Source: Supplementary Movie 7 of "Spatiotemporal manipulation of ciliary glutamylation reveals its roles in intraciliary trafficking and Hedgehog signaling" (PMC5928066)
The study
The authors target a tubulin deglutamylase (an enzyme that removes glutamate side chains from tubulin) to the axoneme, the microtubule core of the primary cilium, in cultured mouse NIH3T3 fibroblasts, and test what glutamylation does in cilia.

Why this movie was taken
It is a photobleaching (FRAP) test of intraflagellar transport (IFT). Cells stably express Neon-IFT88 (shown in grey), a fluorescent label for IFT particles. Left: a cilium with CCP5CD-mCherry-MAP4m, the enzyme's catalytic domain anchored to the axoneme by MAP4m. Right: the control, CCP5CDDM-mCherry-MAP4m, a catalytically inactive mutant. The mCherry signal is not shown. Cells were serum-starved for 24 h. By the methods, two confocal images were taken before the whole cilium region was bleached, then recovery was followed for 20 min. No clock is printed in the frames seen, and the frame interval is not known. The scale bar is probably 2 µm, as in the matching figure, but this is unsure.

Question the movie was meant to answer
After bleaching, does Neon-IFT88 fluorescence return, where in the cilium and how fast, and do the two cilia differ?

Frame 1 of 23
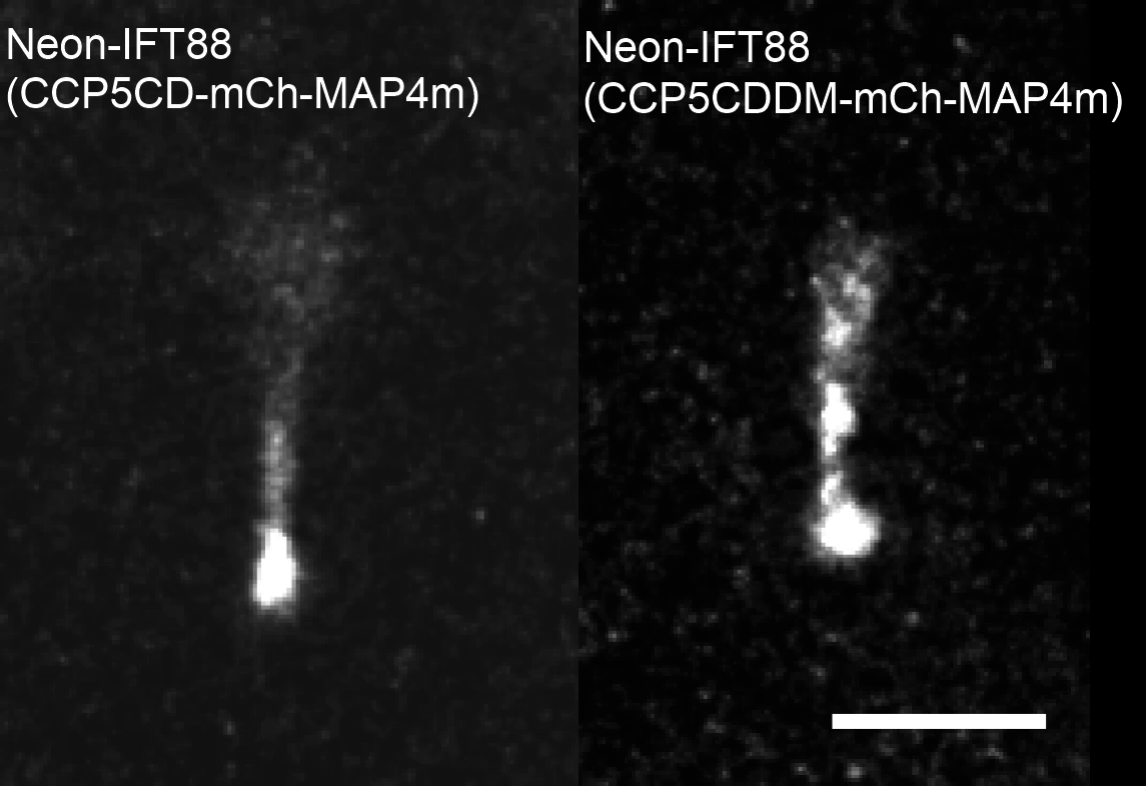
Each fibroblast has a single primary cilium, built on a basal body and supported by an axoneme of microtubules. IFT88 belongs to the IFT-B complex, whose trains are known from other work to be carried tipward by kinesin-2 and back by dynein-2. Trains assemble at the basal body, so the brightest Neon-IFT88 spot at one end of each cilium is most likely the base, where IFT proteins queue before entry. Motors walk on tubulin whose tails carry glutamates, and the active CCP5 domain should trim these while the inactive mutant leaves them in place. Bleaching destroys the fluorescence but not the transport, so any signal that returns must come from unbleached IFT88 arriving from elsewhere in the cell.

Both cilia still hold IFT88 from base to distal region, which fits a pre-bleach state. In the control, IFT88 forms bright clumps along the shaft, probably trains or groups of them. With the active enzyme, the shaft carries only about a third as much signal per length as its base, against about 60% in the control. Distally its IFT88 looks faint because it fans out to two or three times the shaft's width; summed across that width it is no less than at mid-shaft. The free end may be swollen, swaying or out of focus. Sparser IFT on a deglutamylated axoneme could explain the weak shaft, but one cilium per condition, displayed with different backgrounds and saturated bases, cannot establish it, and a still frame says nothing about speed.

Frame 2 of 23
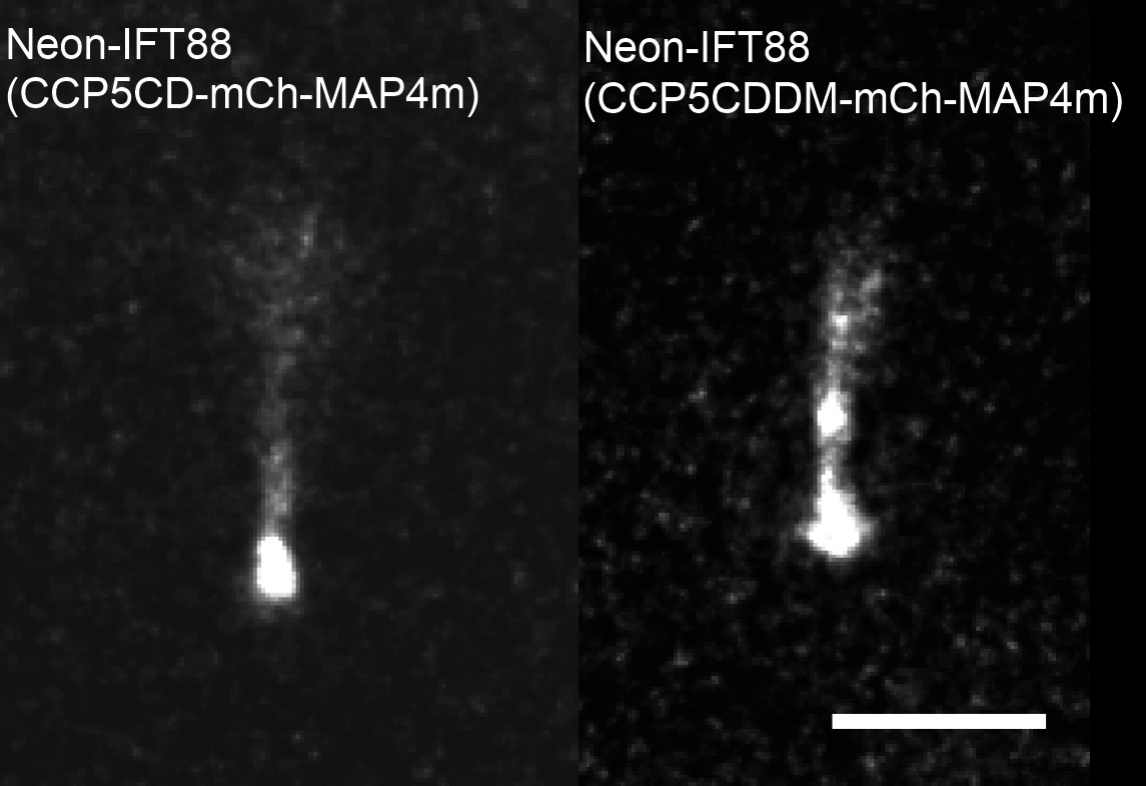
Both cilia remain loaded with IFT88 from base to distal region, so this is most likely the second pre-bleach image: the steady state that recovery must rebuild. In the control, IFT88 has redistributed modestly: the distal clumps have thinned, losing roughly a third of their signal, while the basal pool and mid-shaft clump hold. A narrow waist still separates base from mid-shaft clump, with about the same signal as before, so nothing shows a fresh batch entering. A change in cilium tilt or focus could account for the distal loss. The mid-shaft clump stays in place. If 23 frames span about 20 minutes, they are probably about a minute apart, whereas mammalian IFT proteins are known to move at about 0.4-0.5 µm/s (PMC4171540) and so cross a few micrometres in seconds. That clump is therefore probably a paused accumulation, like the stationary IFT88 aggregates reported in kidney-cell cilia (PMC5451262), or a site that passing trains keep refilling, not one train in transit.

With the active enzyme, IFT88 keeps its compact basal pool, weak shaft and broad distal haze, so the weaker shaft loading persists across both images. How fast IFT88 exchanges remains untested until the bleach.

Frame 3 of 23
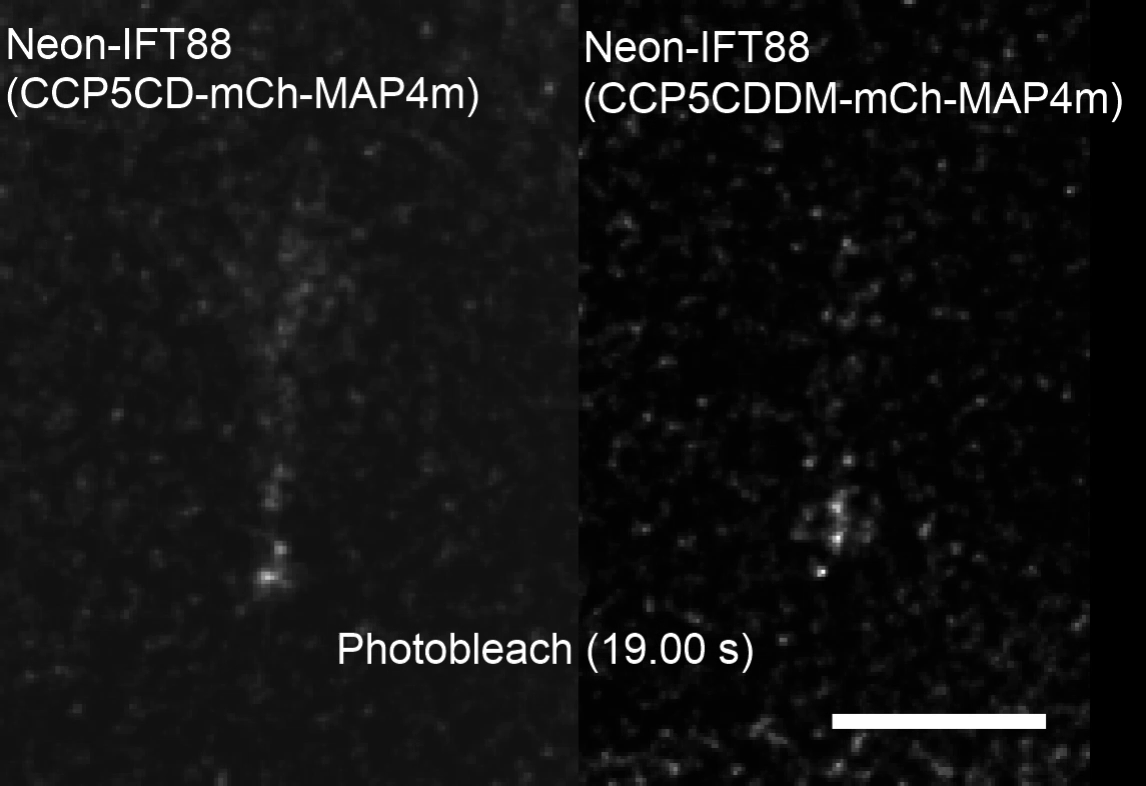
The laser has destroyed most of the Neon fluorescence in both cilia, but the IFT88 protein is probably still there and moving, just dark. The bright basal pools have collapsed to a few weak puncta, and the control has lost its mid-shaft clump, with its shaft now barely above background. Because the base was bleached along with the shaft, neither cilium can refill from its own queue, so recovery needs unbleached IFT88 from the cytoplasm to reach the basal body first.

With the active enzyme, a faint shaft and distal haze remain. They follow the pre-bleach pattern, so they are probably incompletely bleached IFT88 or background, not newly imported trains. This cilium therefore starts from a higher residual, and recovery should be judged against each cilium's own baseline.

The printed 19.00 s may be elapsed time or bleach duration. If elapsed, the pre-bleach images were only seconds apart, which weakens my earlier argument that the control clump was paused.

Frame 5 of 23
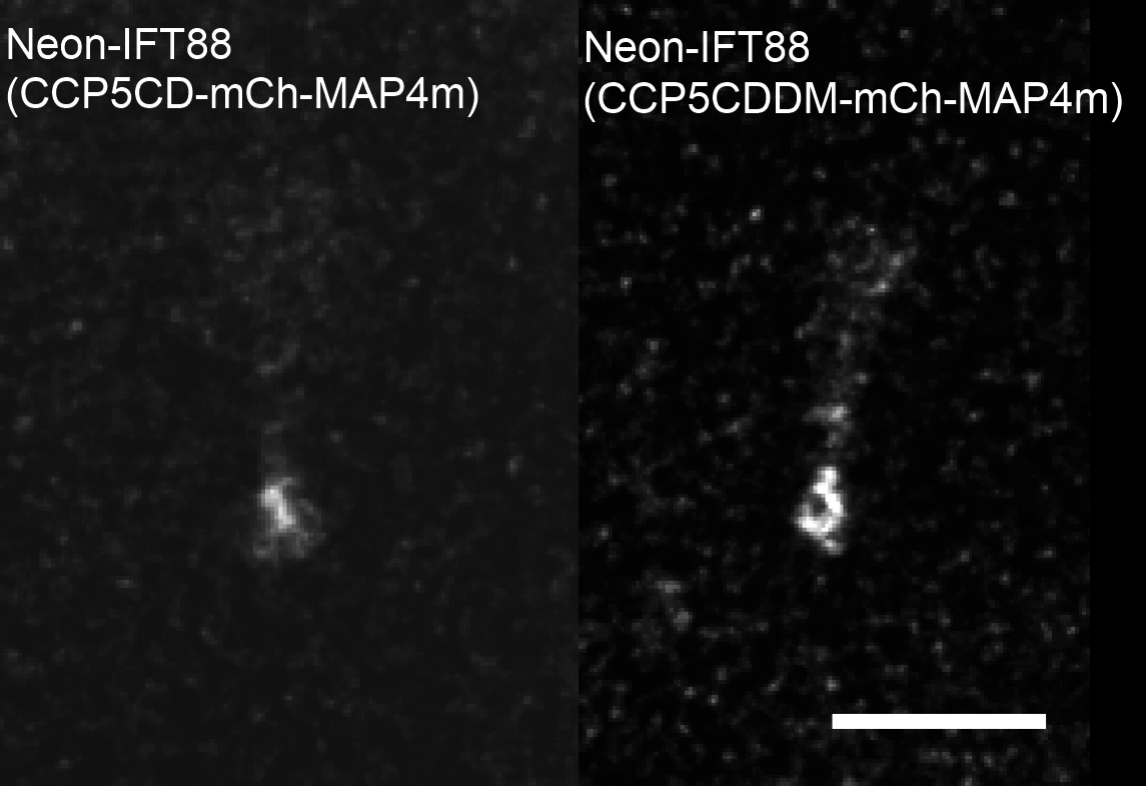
Both cells are now delivering fluorescent IFT88 to the ciliary base, so the cytoplasmic supply and docking at the basal body work with or without active enzyme. The basal pools brighten first and continue to gather signal. In the control, the refilled base takes a ring-like outline, perhaps IFT88 docked at the transition fibres around the basal body, although tilt or noise could produce that shape.

The cilia differ in what passes beyond the base. In the control, IFT88 appears first as puncta along the proximal shaft, then as a faint trail reaching the distal region, as expected if kinesin-2 carries new trains tipward. With the active enzyme, a short proximal signal appears but does not build, and the distal haze has faded, which supports my reading of it as residual. Deglutamylation may therefore limit entry or tipward movement, though focus and display contrast also differ.

The unchanged 19.00 s label was not a running clock, so these images give order but not rate.

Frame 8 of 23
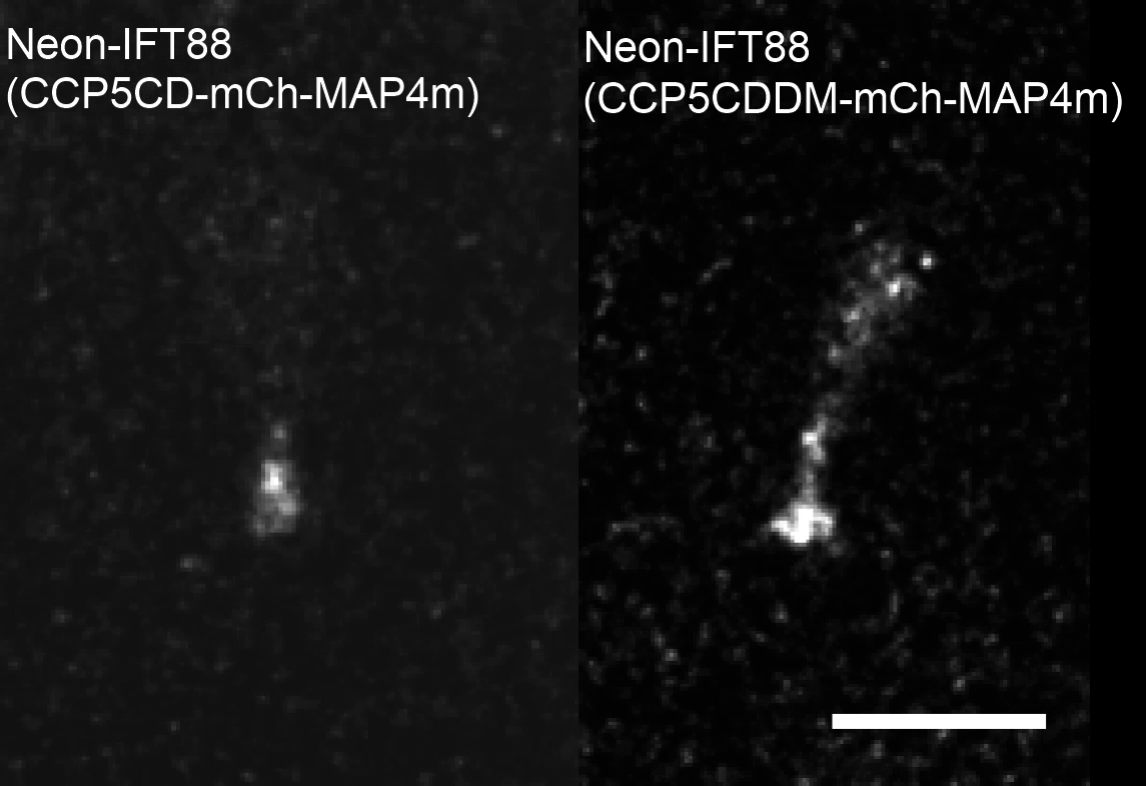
The control cilium is now refilling its whole shaft with IFT88, so newly arrived, unbleached particles are passing from the base into the axoneme and reaching the distal region. Its basal pool stays bright while the shaft signal becomes more continuous, and distal puncta strengthen last. That order fits kinesin-2 carrying trains tipward. The bright shaft puncta change position and intensity between images, but they cannot be followed as individual trains at this sampling, and the cilium also shifts and bends.

With the active enzyme, the basal pool persists without clearly growing. Only a small punctum lies just beyond it, and the distal region remains near background. Supply to the base therefore continues while shaft loading lags, probably because deglutamylated tubulin supports train entry or motor movement less well. This shaft was already dim before bleaching, however, so part of the gap may reflect lower loading or focus.

The control's basal ring did not last, so it was probably tilt or noise rather than resolved transition fibres.

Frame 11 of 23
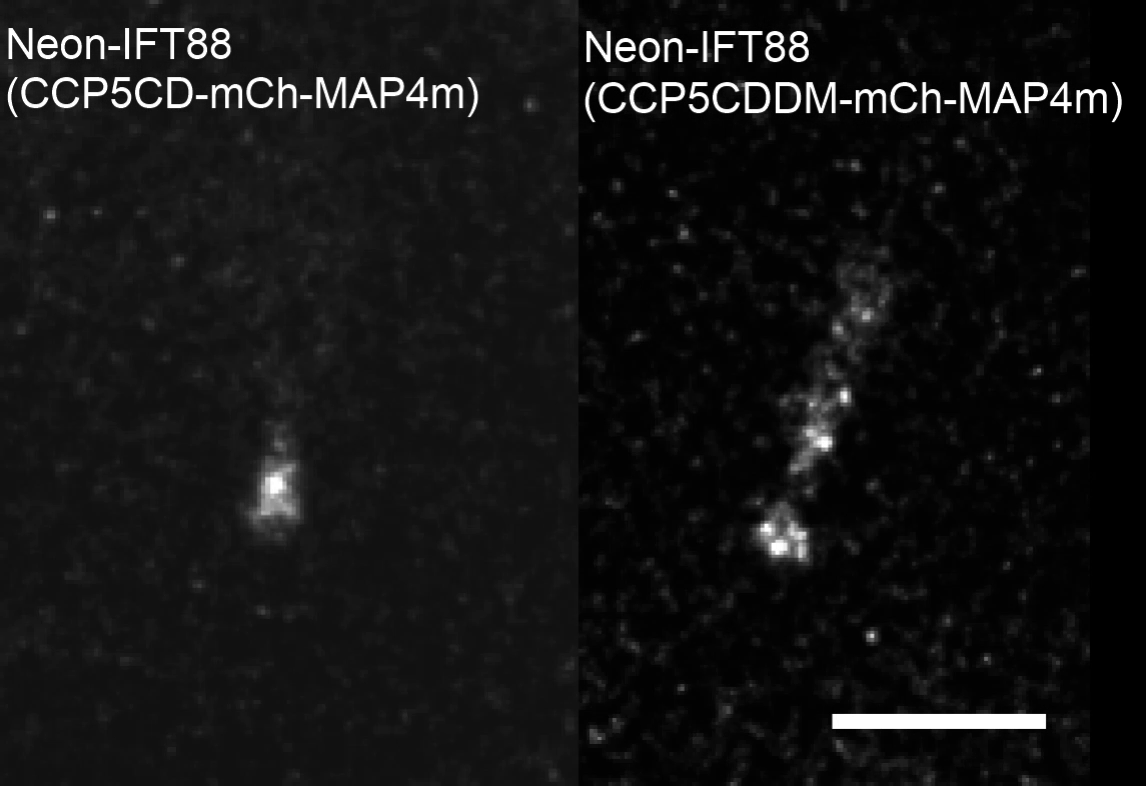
The control cilium now holds newly delivered IFT88 along its length without clearly gaining more, so entry and return may be approaching balance. Its basal pool dims and brightens between images around roughly half its pre-bleach level, and shaft puncta appear at different positions, ending with a stronger group in the proximal half and a weaker distal region. This fits trains moving in and out, but direction cannot be read, and focus changes could contribute.

A dark gap has opened between base and shaft, deeper than the waist seen before the bleach. It may be the transition zone, which IFT88 crosses without accumulating, although the gap was filled one or two images earlier.

With the active enzyme, the basal pool is still gaining IFT88 and now also holds about half its pre-bleach signal, so supply to the base matches the control's. Beyond it there is a short, faint proximal tail, and a weak diffuse signal spreads along the shaft in one image and then sinks again. A base that fills while its shaft does not points to a limit at entry or early tipward transport. This shaft's low pre-bleach loading still matters, and the cilium now projects shorter, so tilt may fold some shaft signal into the base.

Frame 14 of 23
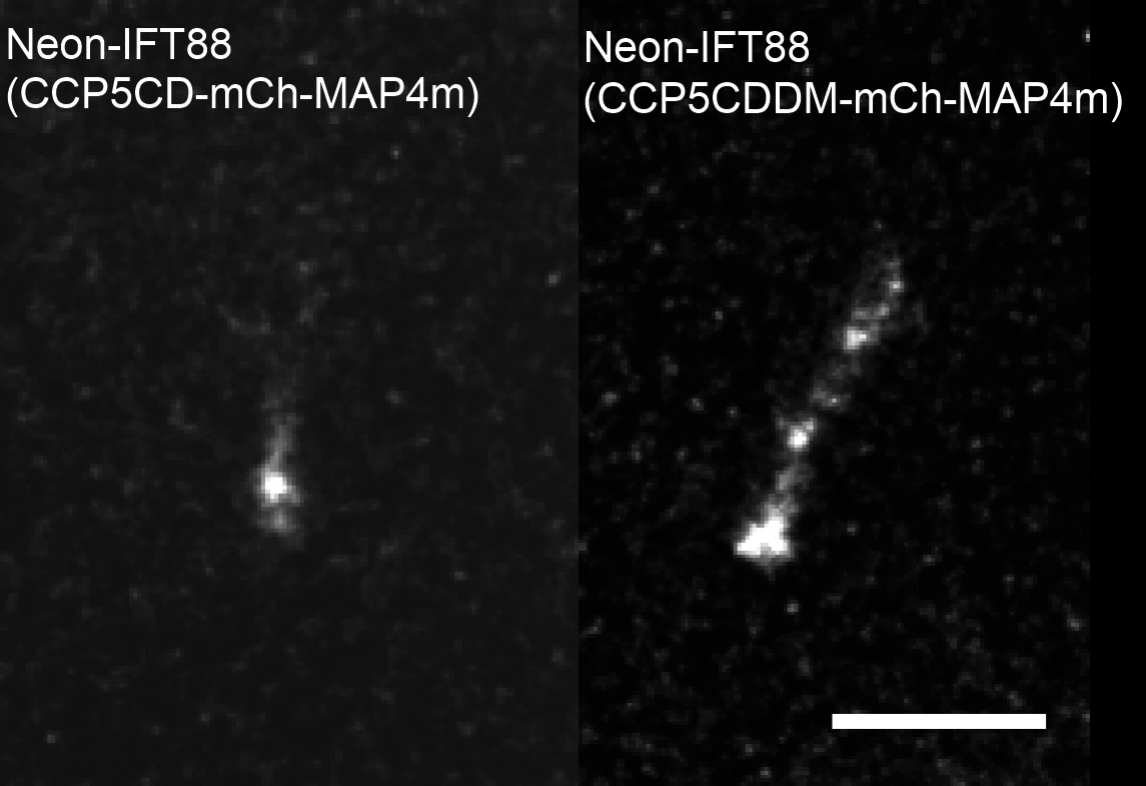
The control cilium keeps exchanging IFT88 at a roughly constant load. Its basal pool is brighter in these images than in the last, but it stays within the range it has swung through since soon after the bleach, about half of its starting level, so this is fluctuation around a plateau. Its shaft stays filled to the distal region while the pattern within it changes: a clump just beyond the base gives way to more even signal, then to separate proximal and distal puncta. Trains entering, pausing and returning could produce this, although individual trains cannot be followed and tilt may contribute.

With the active enzyme, some IFT88 now gets past the base. A thin proximal trail extends, weakens, then returns shorter than at first and continuous with the basal pool. The distal haze meanwhile has sunk to about a fifth of its pre-bleach strength, so the fluorescence that survived there has been draining, bleaching or leaving focus faster than new IFT88 replaces it. Entry is therefore not blocked. A reduced number of trains, or poor progress along deglutamylated microtubules, fits better, but the trail fluctuates and this shaft was dim before bleaching, so slower transport remains unproven.

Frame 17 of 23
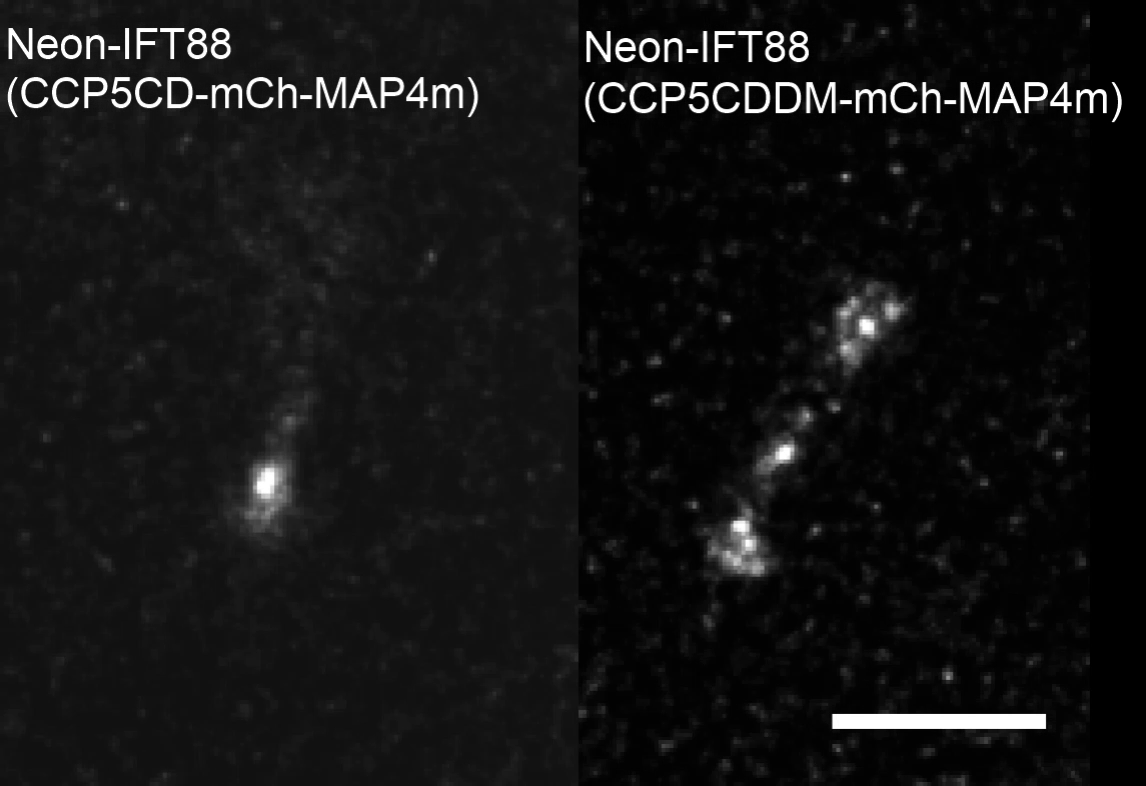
The control cilium now seems to be redistributing IFT88 more than gaining it. The basal pool dims and breaks into smaller clusters. Meanwhile, IFT88 spreads evenly along the shaft, then becomes broad distally, and finally gathers into a compact distal cluster, with a separate proximal punctum and a sparse stretch between them. In other cilia, trains are known to remodel at the tip before dynein-2 carries them back, so this cluster may be a tip turnaround pool. A change in tilt or focus could also produce it, and it has appeared in only the latest image.

With the active enzyme, IFT88 builds up further at the base, which now exceeds half its pre-bleach signal and is fuller, relative to its own start, than the control's. Its proximal trail almost vanishes, then extends again as a thin tail without clearly filling the shaft. The distal haze passes its lowest point and climbs back to about a third of its pre-bleach strength, probably the first new IFT88 to reach that far, though the cilium is also leaning differently. A filling base with late, sparse distal arrival fits limited loading or slow tipward progress.

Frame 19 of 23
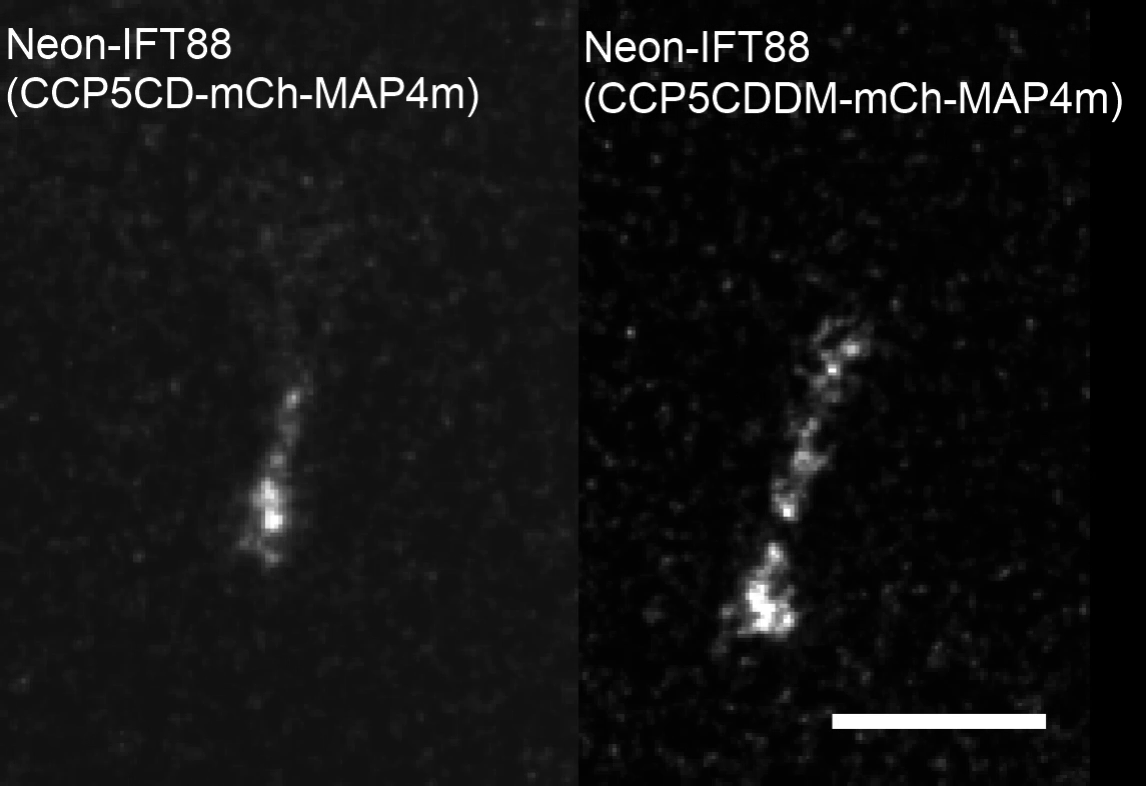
The enzyme-treated cilium is now getting IFT88 farther along its axoneme. The thin proximal trail lengthens and joins a faint distal haze, then stays extended and ends in a distinct punctum partway up the shaft, while the haze weakens again. That punctum could be a train or a stalled group; its direction cannot be read. A bright base with a shaft that fades distally is also what this cilium showed before bleaching, so it may be slowly returning to its own low loading. Late, partial filling fits reduced entry or slower tipward movement on deglutamylated tubulin, but a change in tilt could also bring more shaft into focus.

The control keeps exchanging IFT88 along its full length. Its compact distal cluster disperses while the proximal shaft fills, then puncta spread from base to distal region and the basal pool brightens. The cluster was therefore transient, which weakens my suggestion of a tip turnaround pool. The gap above the base persists, consistent with a transition zone crossed without accumulation.

